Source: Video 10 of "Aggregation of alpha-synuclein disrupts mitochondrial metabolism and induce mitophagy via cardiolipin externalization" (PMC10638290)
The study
The authors use a light-induced protein aggregation tool (LIPA), in which a plant photoreceptor that clusters under blue light (CRYolig2) is fused to mCherry and alpha-synuclein, a protein that accumulates in Parkinson's disease. They use it to ask how alpha-synuclein clustering, as distinct from its overexpression, relates to mitochondria. A version without alpha-synuclein (LIPA-Empty) serves as a control in other movies.

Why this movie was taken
It belongs to a live-imaging series of HEK cells stably expressing LIPA constructs, filmed unstimulated or after 3, 6, 12 or 24 h of blue light. Here the cells express LIPA-alpha-synuclein and had 24 h of light. Red is mCherry, reporting the LIPA-alpha-synuclein protein, diffuse or clustered; green is mitoGFP, a GFP targeted to mitochondria. Single panel, confocal; printed clock 0 to 237.5 s over 96 frames, about 2.5 s apart. Scale bar 10 µm. White arrows and text labels were added by the authors.

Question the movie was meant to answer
How are the red and green signals arranged relative to each other, and does that arrangement change over minutes?

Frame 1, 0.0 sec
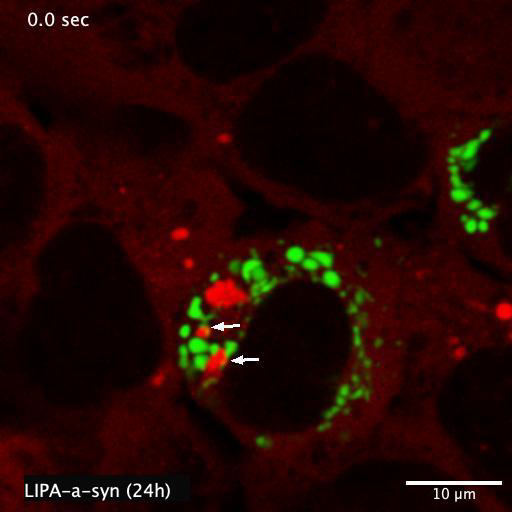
These HEK cells carry alpha-synuclein fused to mCherry and CRYolig2, which oligomerises under blue light and so concentrates a normally soluble, membrane-binding protein into clusters. HEK mitochondria usually form tubules that move, fuse and divide; the movie asks whether clusters, after 24 h of light, lie against mitochondria and stay there.

Clustering is well established but incomplete: LIPA-alpha-synuclein still fills the cytoplasm diffusely and is largely excluded from nuclei, while dense clusters stand out in several cells. In the central cell, an irregular mass about 4 µm across, probably several clusters packed together, sits beside the nucleus among mitochondria. At the two arrowed clusters mCherry and mitoGFP partly overlap, mainly on thin, dim mitochondria: a strand runs from a rounded mitochondrion down the inner side of the upper cluster, and a narrow tail follows the nuclear side of the lower one. That fits close contact, though confocal resolution cannot separate touching from binding or entry.

The mitochondria here are not a tubular network. Near the clusters many are rounded bodies up to about 2 µm wide, suggesting fragmentation and swelling, whereas across the nucleus they are smaller beads and short pieces. Clustered alpha-synuclein could be the cause, but a neighbour with no large cluster beside its mitochondria in this plane also has rounded ones, so light exposure or mitoGFP expression remain possible contributors. Only these two cells show clear mitoGFP, so mitochondria elsewhere go unseen.

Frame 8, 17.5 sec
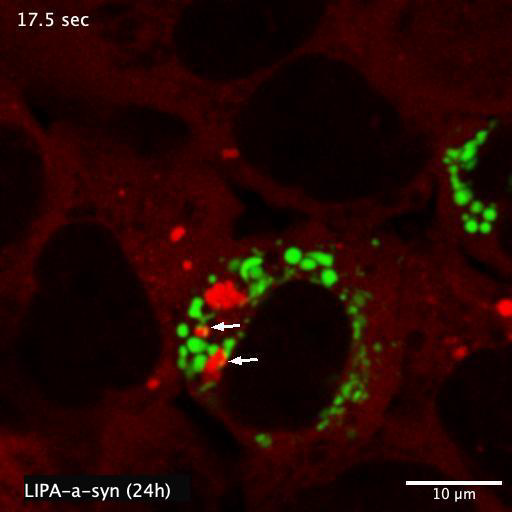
The clusters lying among the mitochondria hold their places while two outside that group travel, so the contact pattern in the central cell is stable over this short interval. Both arrowed clusters keep their mitoGFP-overlapping edges, and the large perinuclear mass keeps its shape and its rounded neighbours. That makes a chance passing contact less likely, but crowding beside the nucleus could hold them together as well as binding could.

In a neighbouring cell, a small cluster shifts about 1.8 µm along the nuclear edge, mostly between 7.5 and 12.5 s, then pauses. A brief run then a stop would suit carriage on a membrane organelle by microtubule motors, though cytoplasmic flow is possible. Another, just outside the central cell's mitochondria-rich side, shifts about 0.6 µm over the first 10 s and also stops. Several other clusters away from labelled mitochondria barely move, so immobility alone does not show mitochondrial tethering.

The large rounded mitochondria show no clear fusion or division, while the small ones across the nucleus rearrange slightly, perhaps partly by moving through focus.

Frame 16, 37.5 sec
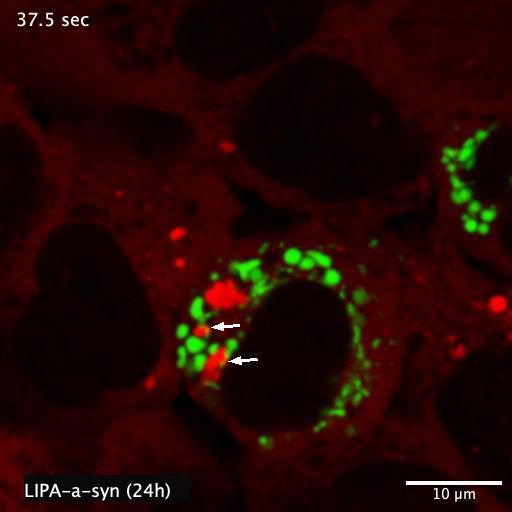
Several clusters outside the mitochondria-rich side of the central cell now shift while those inside it stay put, which strengthens the case that its clusters are held there. In another cell a large round cluster moves almost 1 µm, mostly between 20 and 30 s, then stops. Two smaller ones, including the earlier mover on the nuclear edge, shift about 0.7-0.9 µm, largely after 30 s. These separate starts and stops suit intermittent transport better than shared cytoplasmic flow. One large cluster with no labelled mitochondria nearby still stays put, so immobility does not prove tethering.

Both arrowed clusters keep their mitoGFP overlap. Mitochondria just above the perinuclear mass change outline and merge into a broader shape, possibly fusion or only overlap. Across the nucleus, a faint irregular mitochondrial patch becomes a rounded body of roughly 1.5 µm with no cluster beside it; it could be rounding up or coming into focus.

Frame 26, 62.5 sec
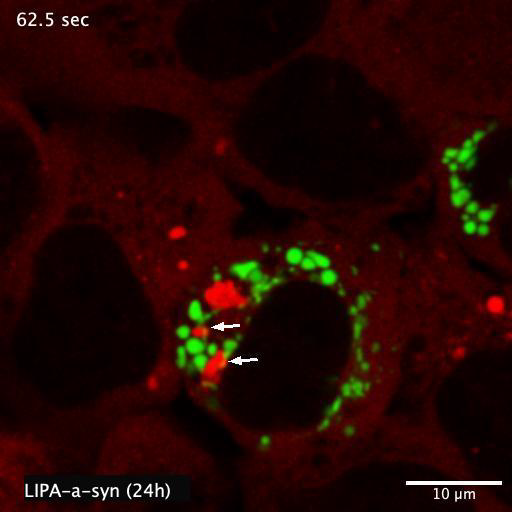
The clusters among the central cell's mitochondria stay in place for another 25 s, and both arrowed ones keep their mitoGFP-overlapping edges, so the contact now outlasts a minute. Yet this interval does little to separate binding from crowding, because the clusters that moved earlier are now nearly at rest too: the large round one and the lower small one shift only about 0.2-0.4 µm. Pauses of this length fit intermittent transport. The nuclear-edge cluster is the exception, drifting about half a micrometre and dimming, probably by leaving the focal plane rather than by dissolving.

Small mitochondria across the nucleus remain mobile, with scattered beads drawing together into a compact group without a cluster beside them. The faint rounded body there turns irregular again between 45 and 50 s, so the earlier change was probably movement through focus, not lasting rounding. Above the perinuclear mass, a dimmer lobe stays distinct beside a brighter one; matrix GFP normally mixes after full fusion, which favours overlap.

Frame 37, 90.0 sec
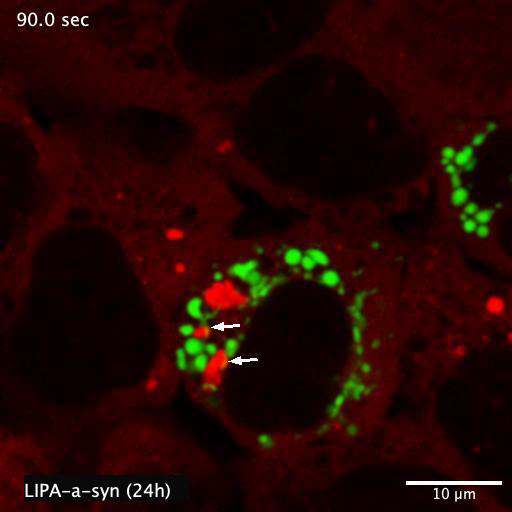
The mitochondria around the arrowed clusters reshape while the clusters stay put, so the contact now lasts 90 s without being rigid. Between the perinuclear mass and the upper arrowed cluster, an oval mitochondrion becomes crescent-shaped, clearly so from about 75 s. A rounded one on the cluster's outer side flattens and shifts roughly 0.3 µm toward it. The crescent's hollow contains no bright cluster, so it is not visibly wrapping one. An unlabelled organelle could be indenting it, or a cup-shaped mitochondrion could be turning through the focal plane; cup and ring forms occur in stressed mitochondria elsewhere, but this movie does not measure stress.

Both clusters keep some mitoGFP overlap, but the lower one's is now about a third smaller than at the start, while its dim far end sharpens and its visible area grows by nearly a fifth since 62.5 s. The perinuclear mass keeps its size, so the lower cluster is probably tilting into focus rather than growing.

Outside that group, two neighbouring clusters shift together by only about 0.3-0.5 µm, which could be shared cytoplasmic drift. Across the nucleus, the recently compacted mitochondrial beads loosen into an irregular patch, so that gathering was transient. These smaller mitochondria remain more mobile than the swollen ones beside the clusters, although size and crowding could explain that difference.

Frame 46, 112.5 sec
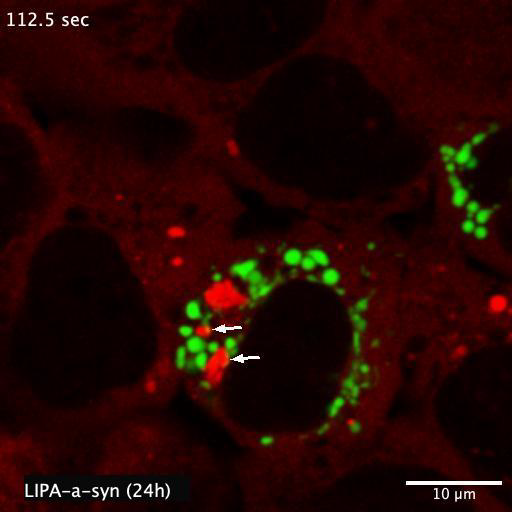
A small cluster on the mitochondria-rich far side of the nucleus meets a small mitochondrion, so contacts may form anew as well as persist. Over about 20 s this LIPA-alpha-synuclein spot travels a little over 1 µm and brightens, ending against the mitochondrion with their edges overlapping. Brightening could mean it also rose into focus, and one meeting cannot show capture; staying attached while either moves would be stronger evidence.

Both arrowed clusters keep their mitoGFP overlap, now past 110 s. The crescent-shaped mitochondrion beside them rounds up again by about 100 s, so its hollow was transient, whether from passing indentation or rotation through focus, and gives no sign of lasting damage or engulfment.

Elsewhere, the elongated cluster at a neighbouring cell's nuclear edge shifts about 0.8 µm and reorients, mainly between 100 and 105 s. Another short run after a pause again fits intermittent transport.

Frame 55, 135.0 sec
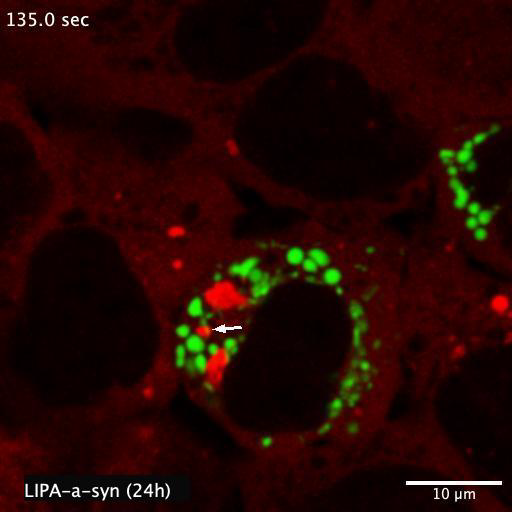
The newly formed contact on the far side of the nucleus comes apart, so this meeting was transient, not capture. The small LIPA-alpha-synuclein cluster still touches its mitochondrion at about 120 s, is separate by 125 s, and ends nearly 2 µm away and dimmer, while the mitochondrion barely moves. Dimming probably means it is also leaving the focal plane, so part of the separation could be in depth. Either way, the two did not travel as a unit.

The upper arrowed cluster, by contrast, keeps its mitoGFP-overlapping edge, and the lower one stays against its neighbours; its arrow disappears by 135 s, but the cluster does not. Size, crowding or binding could explain why these contacts outlast the small cluster's. The mitochondrion that had flattened toward the upper cluster rounds up and shifts about 0.3 µm away by 125 s, so that approach was reversible.

Across the nucleus, small mitochondria keep rearranging, while the large swollen ones largely hold position.

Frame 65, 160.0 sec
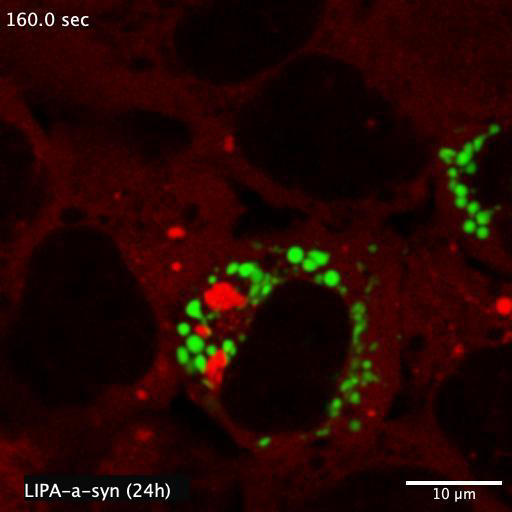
The two arrowed LIPA-alpha-synuclein clusters keep their mitoGFP-overlapping edges to 160 s, and the remaining arrow goes without any change in the cluster it marked. The thin mitoGFP strand that has lain along the upper cluster since the start now stands out more clearly, running down from the rounded mitochondrion above. Its persistence makes a narrow mitochondrial extension, or a separate thin mitochondrion lodged there, likelier than a passing one.

Mitochondria change outline without a matching movement of clusters. Beside the perinuclear mass, an elongated one resolves into two touching beads late in the interval, while a two-lobed one at the outer edge of the group rounds up. In the neighbouring labelled cell, a mitochondrion with no visible cluster beside it also becomes beaded, so contact is not required. Pearling, division or separation of overlapping organelles could explain this.

On the far side of the nucleus, the released small cluster stays visible, brightens at times and ends roughly 1.4 µm farther outward, about 2 µm from its former mitochondrial partner, which barely moves. That supports independent movement, with changes in depth altering its brightness. In another cell, the large round cluster creeps back about half a micrometre.

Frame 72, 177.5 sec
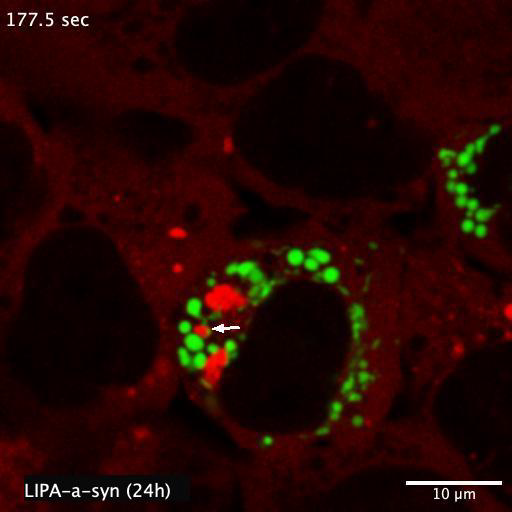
The upper arrowed LIPA-alpha-synuclein cluster keeps its mitoGFP-overlapping edge, its arrow now restored, and the lower one stays against its neighbours, so these contacts approach three minutes. The thin mitoGFP strand on the upper cluster also branches beneath the perinuclear mass. The overlap therefore follows this narrow mitochondrion rather than the swollen ones, whose positions and outlines change only slightly.

On the far side of the nucleus, what is probably the same small cluster lies dimmer and back within about 1.1 µm of the centre of its former mitochondrial partner, which shifted about half a micrometre toward it. Repeated encounters fit a mobile cluster in a crowded cytoplasm, although intermittent attraction cannot be excluded and dimming suggests a different depth.

In other cells, the large round cluster speeds up its slow return, moving roughly 0.8 µm, most of it by 170 s. A smaller one shifts about 1 µm and dims, mainly between 167.5 and 172.5 s. Movement without labelled mitochondria nearby again suits intermittent transport, although the round cluster's gradual start could also be flow.

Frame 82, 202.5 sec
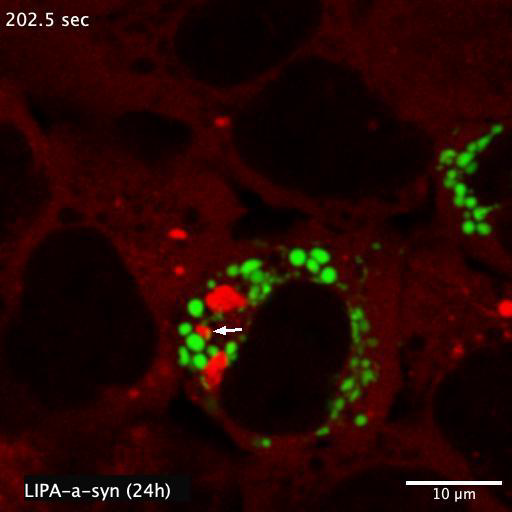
A LIPA-alpha-synuclein cluster in a neighbouring cell makes its longest run so far, while those among the central cell's mitochondria stay put. This elongated cluster rests beside the nucleus until about 185 s, travels roughly 2.5 µm along the cytoplasm by 195 s, then stops and turns crosswise. A directed run of about 0.25 µm/s between pauses suits motor-driven carriage on a membrane, although local flow remains possible. In another cell, the large round cluster reverses by about 0.6 µm, mainly between 187.5 and 192.5 s, then stops; a reversal argues against steady one-way flow there.

The upper arrowed cluster keeps a mitoGFP-overlapping edge past 200 s, and the lower one stays against its swollen neighbours. Persistent contact therefore remains compatible with binding, but confinement in this crowded group could produce it too.

Beside the perinuclear mass, a mitochondrial patch resolves into more distinct lobes, and small mitochondria across the nucleus loosen and shift. Separation of overlapping organelles could explain this without division. On the far side of the nucleus, the small cluster drifts out to about 1.7 µm from its former partner's centre by 187.5 s, then returns to about 1.2 µm, dim but still visible near its edge. It lingers near this mitochondrion without moving as one unit with it.

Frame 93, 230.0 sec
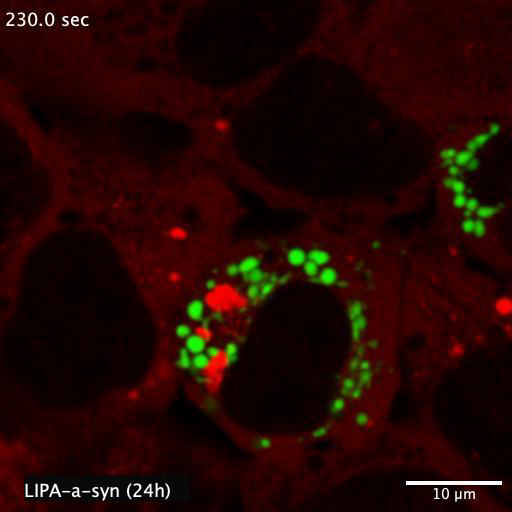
The LIPA-alpha-synuclein clusters among the central cell's mitochondria remain in place, while a small one outside that group shifts about 0.8 µm, mostly between 215 and 225 s. It comes no nearer to the mitochondria, so nothing suggests attraction toward them. A short move between rests resembles the earlier runs, although local cytoplasmic drift is possible; the elongated cluster that ran before stays nearly still. The upper arrowed cluster still touches neighbouring mitochondria when its arrow goes, although its mitoGFP-overlapping edge looks weaker by 230 s, perhaps because the thin mitochondrion there shifts in depth. The lower cluster stays against its swollen neighbours. Contact therefore lasts nearly four minutes, but binding and confinement remain unresolved.

Across the nucleus, small mitochondria draw into narrower groups, again without a large cluster beside them. The small wandering cluster stays within about 1.3 µm of the centre of its former mitochondrial partner, nearly fading around 215 s, and lies against it again from about 225 s. Their edges meet a second time, so the two re-encounter each other; its faintness leaves a little doubt that it is the same cluster, and staying near does not establish capture.

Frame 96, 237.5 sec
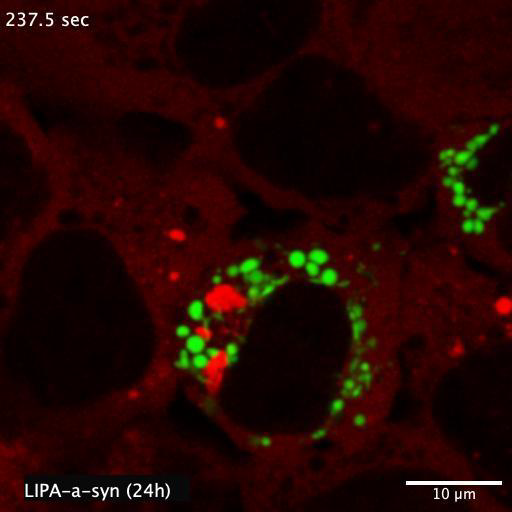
The LIPA-alpha-synuclein clusters among the central cell's mitochondria end the movie where they began, while a small mitochondrion slides past one of them. Over these 7.5 s it moves about 0.8 µm around the perinuclear mass's outer edge, slowing near the end, and the mass neither follows nor changes shape. At least this mitochondrion is not firmly held there; a short motor-driven movement or crowding by neighbours could have shifted it.

The upper arrowed cluster still has its mitoGFP-overlapping edge, so the weakening at 230 s did not lead to separation. The lower cluster stays against its swollen neighbours. Across the nucleus, the narrow mitochondrial groups loosen again, and the dim cluster at the outlying mitochondrion becomes too faint to follow.

Over four minutes, then, large clusters keep stable contacts among mitochondria that can still move and reshape, while smaller contacts come and go. Whether alpha-synuclein binds these mitochondria or caused their swelling cannot be decided here without the LIPA-Empty and unstimulated comparisons.

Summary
LIPA-alpha-synuclein is a normally soluble, membrane-binding protein that blue light drives into clusters through CRYolig2. After 24 h of light these HEK cells hold dense clusters, yet much of the protein remains diffuse. In the central cell, a perinuclear mass and the two arrowed clusters sit among rounded, probably swollen mitochondria, and their positions change by no more than about 0.6 µm from 0 to 237.5 s. The mitochondria around them still reshape: one forms a crescent by about 75 s and rounds up again by 100 s, and another slides past the mass at the end. On the far side of the nucleus, smaller mitochondria repeatedly gather and loosen. A small cluster there touches a mitochondrion from about 105 to 122.5 s, wanders up to about 2 µm away, and probably meets it again from about 225 s. In neighbouring cells, clusters rest and then move in short runs, the longest about 2.5 µm between 185 and 195 s, which suits intermittent motor transport. No cluster clearly forms or dissolves, so the movie shows an established state.

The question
The movie answers this partly. The large clusters lie against mitochondria with limited overlap at their edges, and this arrangement persists for nearly four minutes (compare 0, 62.5, 135, 177.5 and 237.5 s). At the arrowed clusters the overlap falls mainly on thin, dim mitochondria, not on the swollen ones. The upper cluster keeps some overlap throughout; the lower one stays in contact, but its overlap shrinks by about a third by 75-90 s as more of the cluster comes into view, probably by tilting. A small cluster's contact comes and goes. Many clusters lie where mitochondria are unlabelled. Confocal resolution cannot separate touching from binding or entry, and crowding could maintain proximity. In the paper's LIPA-Empty movie at 24 h, a cluster also sits among mitochondria throughout, so lasting proximity alone is not specific to alpha-synuclein. In earlier LIPA work, electron microscopy showed alpha-synuclein inclusions ringed by mitochondria and endoplasmic reticulum, with distorted mitochondria inside (PMC8936469).

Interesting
First, the central cell's large clusters share one side of the nucleus with many of its swollen mitochondria, while smaller mitochondria occupy the other. This could reflect local damage or collection near the centrosome, as in aggresomes. The asymmetry is clear, its cause uncertain; centrosome and vimentin staining across many cells would test it.

Second, the labelled neighbour also has rounded mitochondria, which become more beaded by 160 s with no visible cluster beside them. The LIPA-Empty cell at 24 h has mostly short, rounded mitochondria too, and in the unstimulated LIPA-alpha-synuclein cell short tubules become more beaded during filming. Light, imaging or mitoGFP expression could therefore contribute; oxidative stress makes mitochondria spherical in other cells (PMC5320486). I am fairly sure of the shapes, but these are single cells and clusters may lie out of plane; z-stacks, membrane-potential dyes and light-only controls would help.

Third, some clusters run and pause, and one large round cluster reverses, while the large ones in the central cell stay still. Small clusters may ride on vesicles or lysosomes. Confidence is moderate, since flow and focal drift remain possible; LAMP1 or Rab co-labelling, nocodazole and faster 3D tracking would test it.

